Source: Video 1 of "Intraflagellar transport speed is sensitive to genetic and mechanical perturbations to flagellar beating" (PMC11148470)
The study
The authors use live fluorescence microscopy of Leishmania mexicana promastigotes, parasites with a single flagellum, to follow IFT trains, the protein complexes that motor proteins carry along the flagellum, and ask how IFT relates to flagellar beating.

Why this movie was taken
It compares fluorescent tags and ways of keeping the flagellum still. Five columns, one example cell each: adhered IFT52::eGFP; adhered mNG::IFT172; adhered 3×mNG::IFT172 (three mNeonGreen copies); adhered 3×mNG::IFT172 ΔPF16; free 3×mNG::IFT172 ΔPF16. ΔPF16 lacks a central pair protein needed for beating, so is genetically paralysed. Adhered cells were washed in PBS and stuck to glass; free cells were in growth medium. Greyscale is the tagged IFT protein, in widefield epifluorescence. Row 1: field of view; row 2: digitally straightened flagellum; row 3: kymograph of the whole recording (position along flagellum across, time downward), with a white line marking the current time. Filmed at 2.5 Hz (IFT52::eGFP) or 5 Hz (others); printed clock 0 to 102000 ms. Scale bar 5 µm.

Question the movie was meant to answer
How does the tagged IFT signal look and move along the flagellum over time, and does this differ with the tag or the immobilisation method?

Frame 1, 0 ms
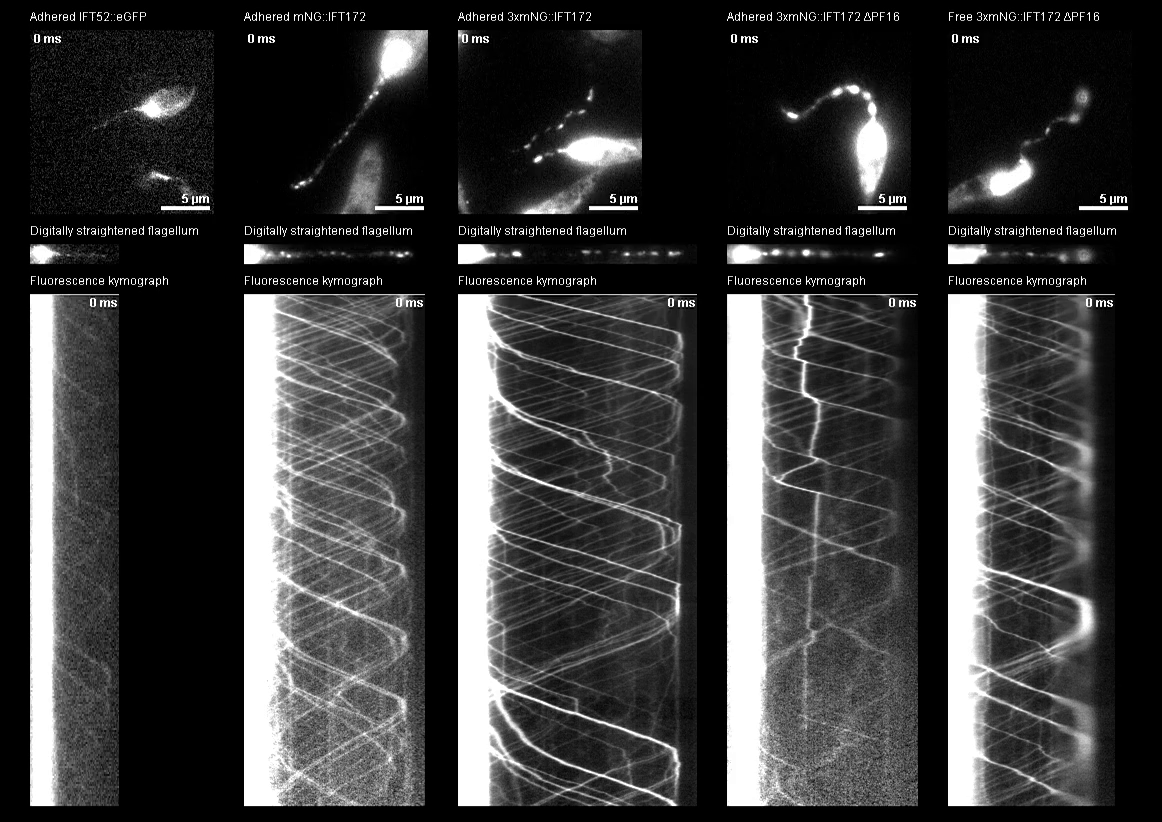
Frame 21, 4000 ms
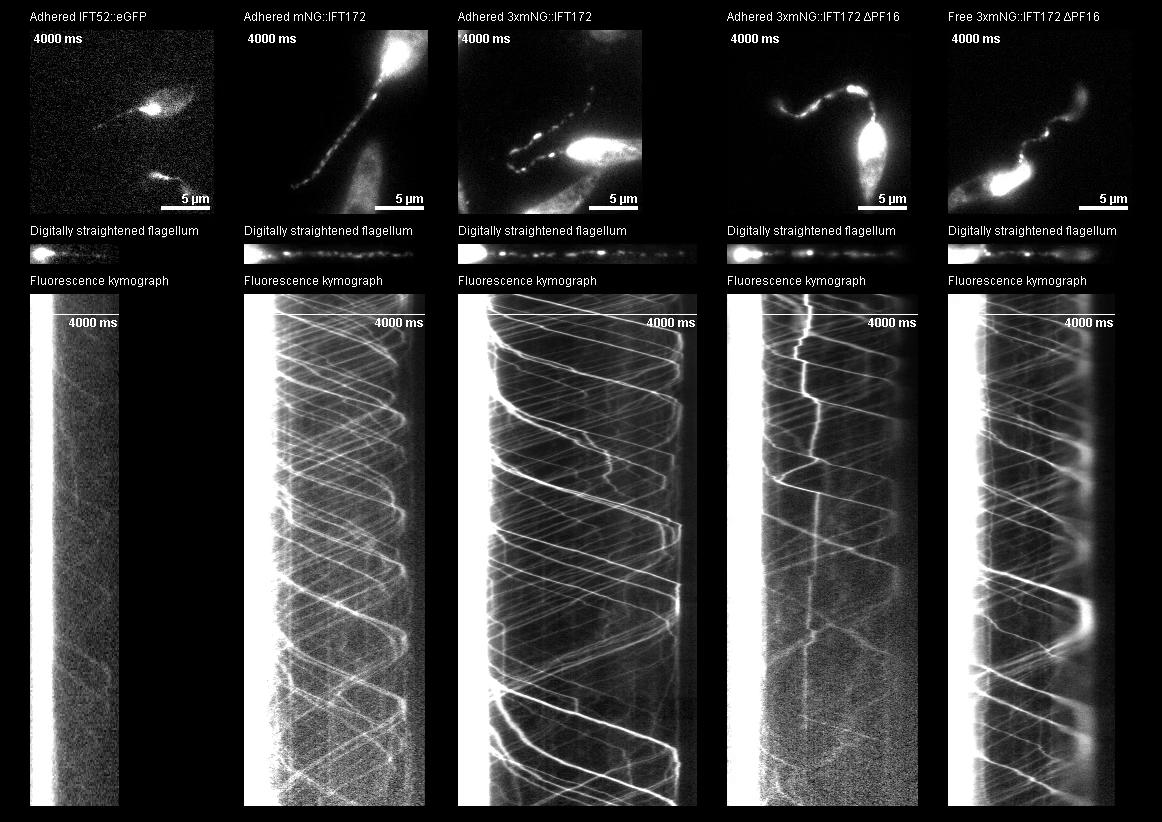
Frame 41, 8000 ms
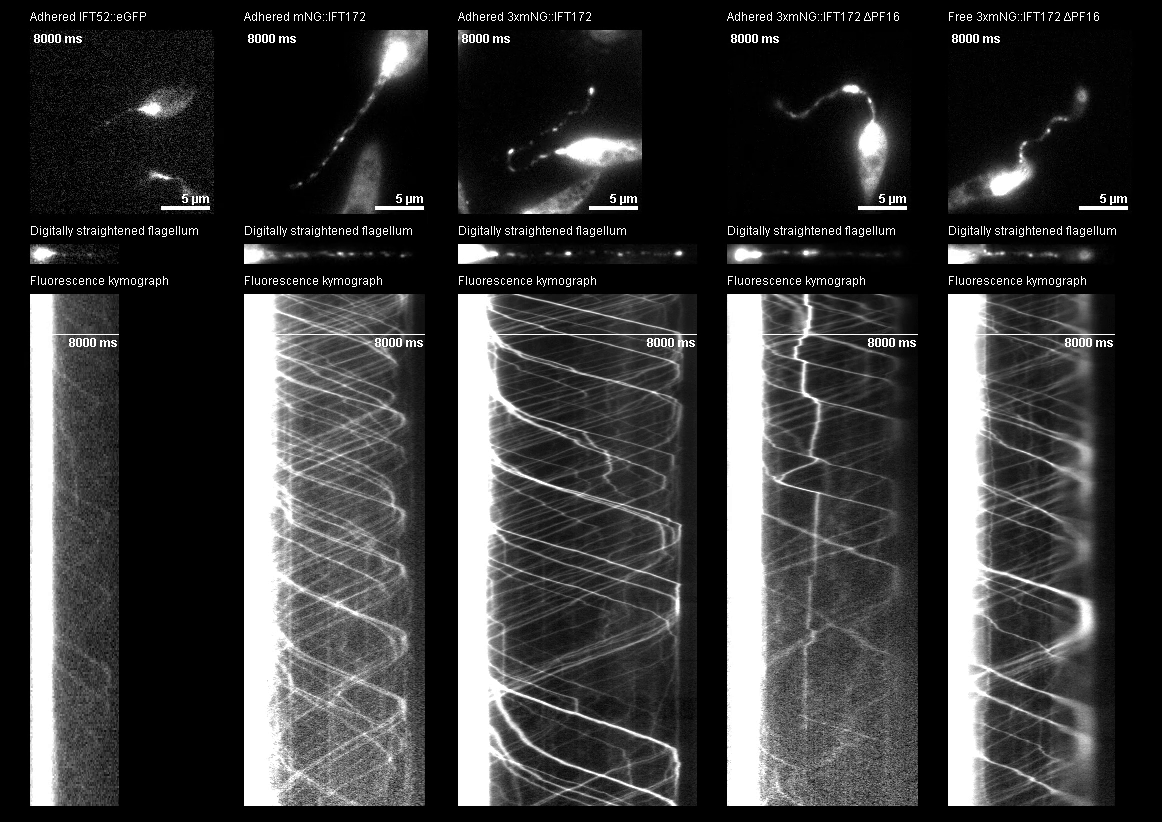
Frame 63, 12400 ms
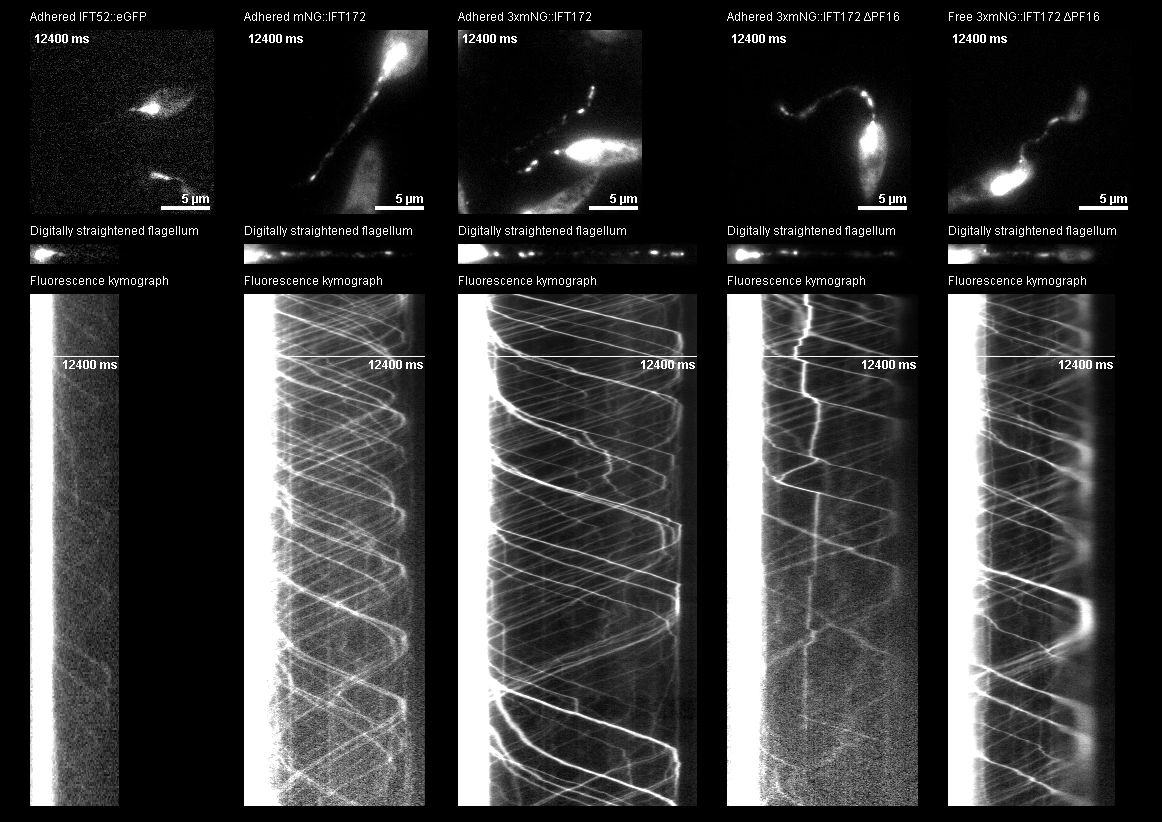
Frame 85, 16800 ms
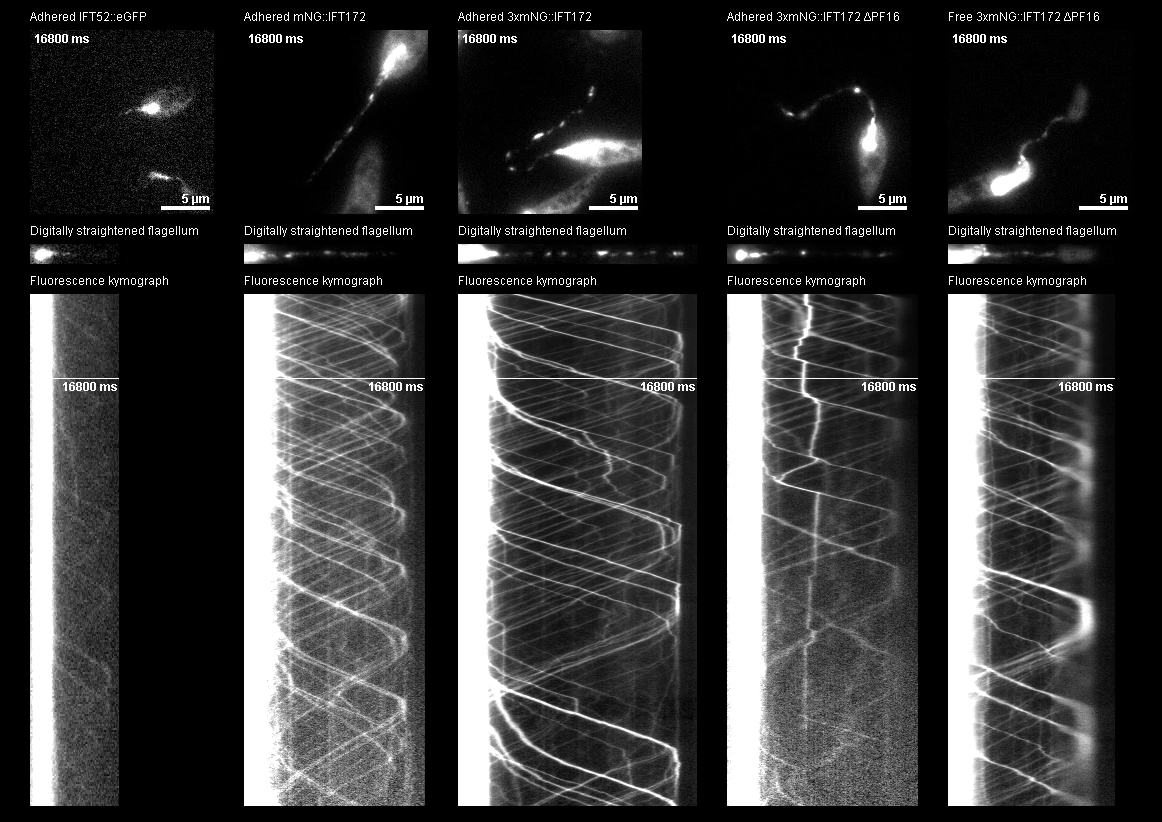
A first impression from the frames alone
A stalled train steps tipward when other trains reach it and slips baseward between encounters. Seen: one bright punctum is held in the proximal flagellum from the start. Near 13, 20 and 32.5 s an outgoing train reaches it, the signals overlap, the held punctum shifts tipward (about 1-1.5 µm in the first two encounters), and a weaker signal continues to the tip. Between encounters it drifts or steps baseward (about 8-9 s and about 27-32 s). Established: trains carry kinesin-2 outward and dynein-2 inward. Inference: a passing train may mechanically drag a loosely tethered one or lend it motors, with a baseward pull dominating in between. This would be direct train-to-train coupling rather than independent traffic. Widefield overlap could instead reflect an identity swap, in which the old train leaves and the newcomer is caught.

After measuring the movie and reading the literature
A stalled train shifts when some trains pass
In one paralysed Leishmania flagellum, a transport train stuck partway along moved towards the tip during 4 of 9 detected passages of other trains, as if briefly towed, but 5 passages did not move it and a second cell gave only one similar event in four passages.

First, what is missing: the test by passing train does not reach significance (p 0.09-0.12), and material identity, motors and doublet cannot be tested in a one-colour movie.

IFT trains normally run without stopping between flagellum base and tip. In the adhered, paralysed (ΔPF16) cell one bright train is stuck 3-6 µm out. The reader's three events are real: the spot moves outward by 0.9 µm at 13 s, about 1.5 µm at 20 s and 0.6-0.7 µm at 32.5 s as an outgoing train reaches it, and creeps baseward in between. At about 37 s, while running baseward, it meets another outgoing train; the signals move out together and a stationary spot reappears near the old place.

It is not a rule. Of nine outgoing trains detected, four moved the spot and five did not. Asked the other way, four of five tipward runs of at least 0.5 µm coincide with a detected train (p = 0.033); the fifth, near 66 s, coincides with a retrograde train.

Two details favour brief coupling. At 20 s the joined pair travels at 0.8 µm/s, against 1.9 before and 2.4 after; at 13 s there is little slowing. And the brighter spot stays behind: at 20 s both spots keep 0.72-0.74 of their light, whereas a full swap needs 0.97 and 0.55 with bleaching about 0.82-0.85. Partial exchange remains open, and the 13 s spot is saturated. A repeated stopping place near px 90 suggests a local obstacle may set where it is dropped (inference).

A second adhered cell, with PF16 intact, is mostly negative. One small stalled spot vanishes as a bright train arrives and two adjacent peaks leave, but two trains pass a spot at px 34 without moving it, and a spot at px 160 seems to survive a bright train: about one in four. V2 and V3 are too short to test this.

The paper prints this kymograph in Fig. 1A and counts stalls in Fig. 3G-H, but passages read do not describe encounters. The nearest paper opened reports Chlamydomonas trains stopping at some opposite-direction crossings; the same-direction displacement of a stopped train is what is left as new. A trypanosome doublet paper could not be read.

Best reading: transient coupling in a minority of passages, about 50%, essentially from one cell; chance about 22%, exchange about 15%. Two-colour or photoconversion imaging of many stalls would decide it.

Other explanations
1. Chance coincidence of independent bidirectional stepping: about 22%. For: p 0.09-0.12 by train, unmatched steps, 5 of 9 and about 3 of 4 passages without effect. Against: 4 of 5 large tipward runs coincide with a train (p = 0.033), and the spots overlap as motion starts.
2. Partial or full identity exchange: about 15%. A full swap fits the E1-E3 brightness poorly; partial exchange is not excluded. In E4 the final stationary spot (633) against merged signal (1297) cannot be assigned.
3. Recurrent capture site near px 90-91 (stops after E2, E3, E4): about 10% as the sole cause; it could set where the train is dropped but does not start the motion.
4. Overlap, drift or straightening artefact: about 3%. The shift persists after separation, the base stays put, and no frames are duplicated.

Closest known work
PMC11770126 (nearest; opened in passages): Chlamydomonas VashL mutants, trains stop when crossing opposite-polarity trains, explained as collisions on one tubule, and only some crossings have an effect. Same: train-to-train interference in a minority of passages. Differs: opposite directions and a stop; here a same-direction train appears to move a stopped one. That is what is left as new.
PMC11148470 (source, opened): stalls counted, this kymograph printed, displacement not described in passages read.
PMC3679542 (opened in passages): pauses through surface adhesion of membrane glycoproteins; no displacement by passing trains in those passages.
PMC5662288 (abstract only): trains split and mix at the tip.
Bertiaux et al. 2018, cited by the source for doublet restriction in T. brucei: not found by search; the id I guessed was not in the open collection, so unread and an important gap.

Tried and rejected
Claim that every passage moves the spot: rejected, 5 of 9 did not. Claim that passing trains generally clear stalls: rejected, about 1 of 4 in the second cell, with px 34 and px 160 persisting. Train-conditioned randomisation: not significant. Fixed-window displacement misreads E3 because the spot reverses quickly. A slow spot in the same adhered cell (frames 140-168) was already moving tipward before the next train reached it, so it was not counted. Tracking after about 82 s is unreliable. V2 and V3 too short.

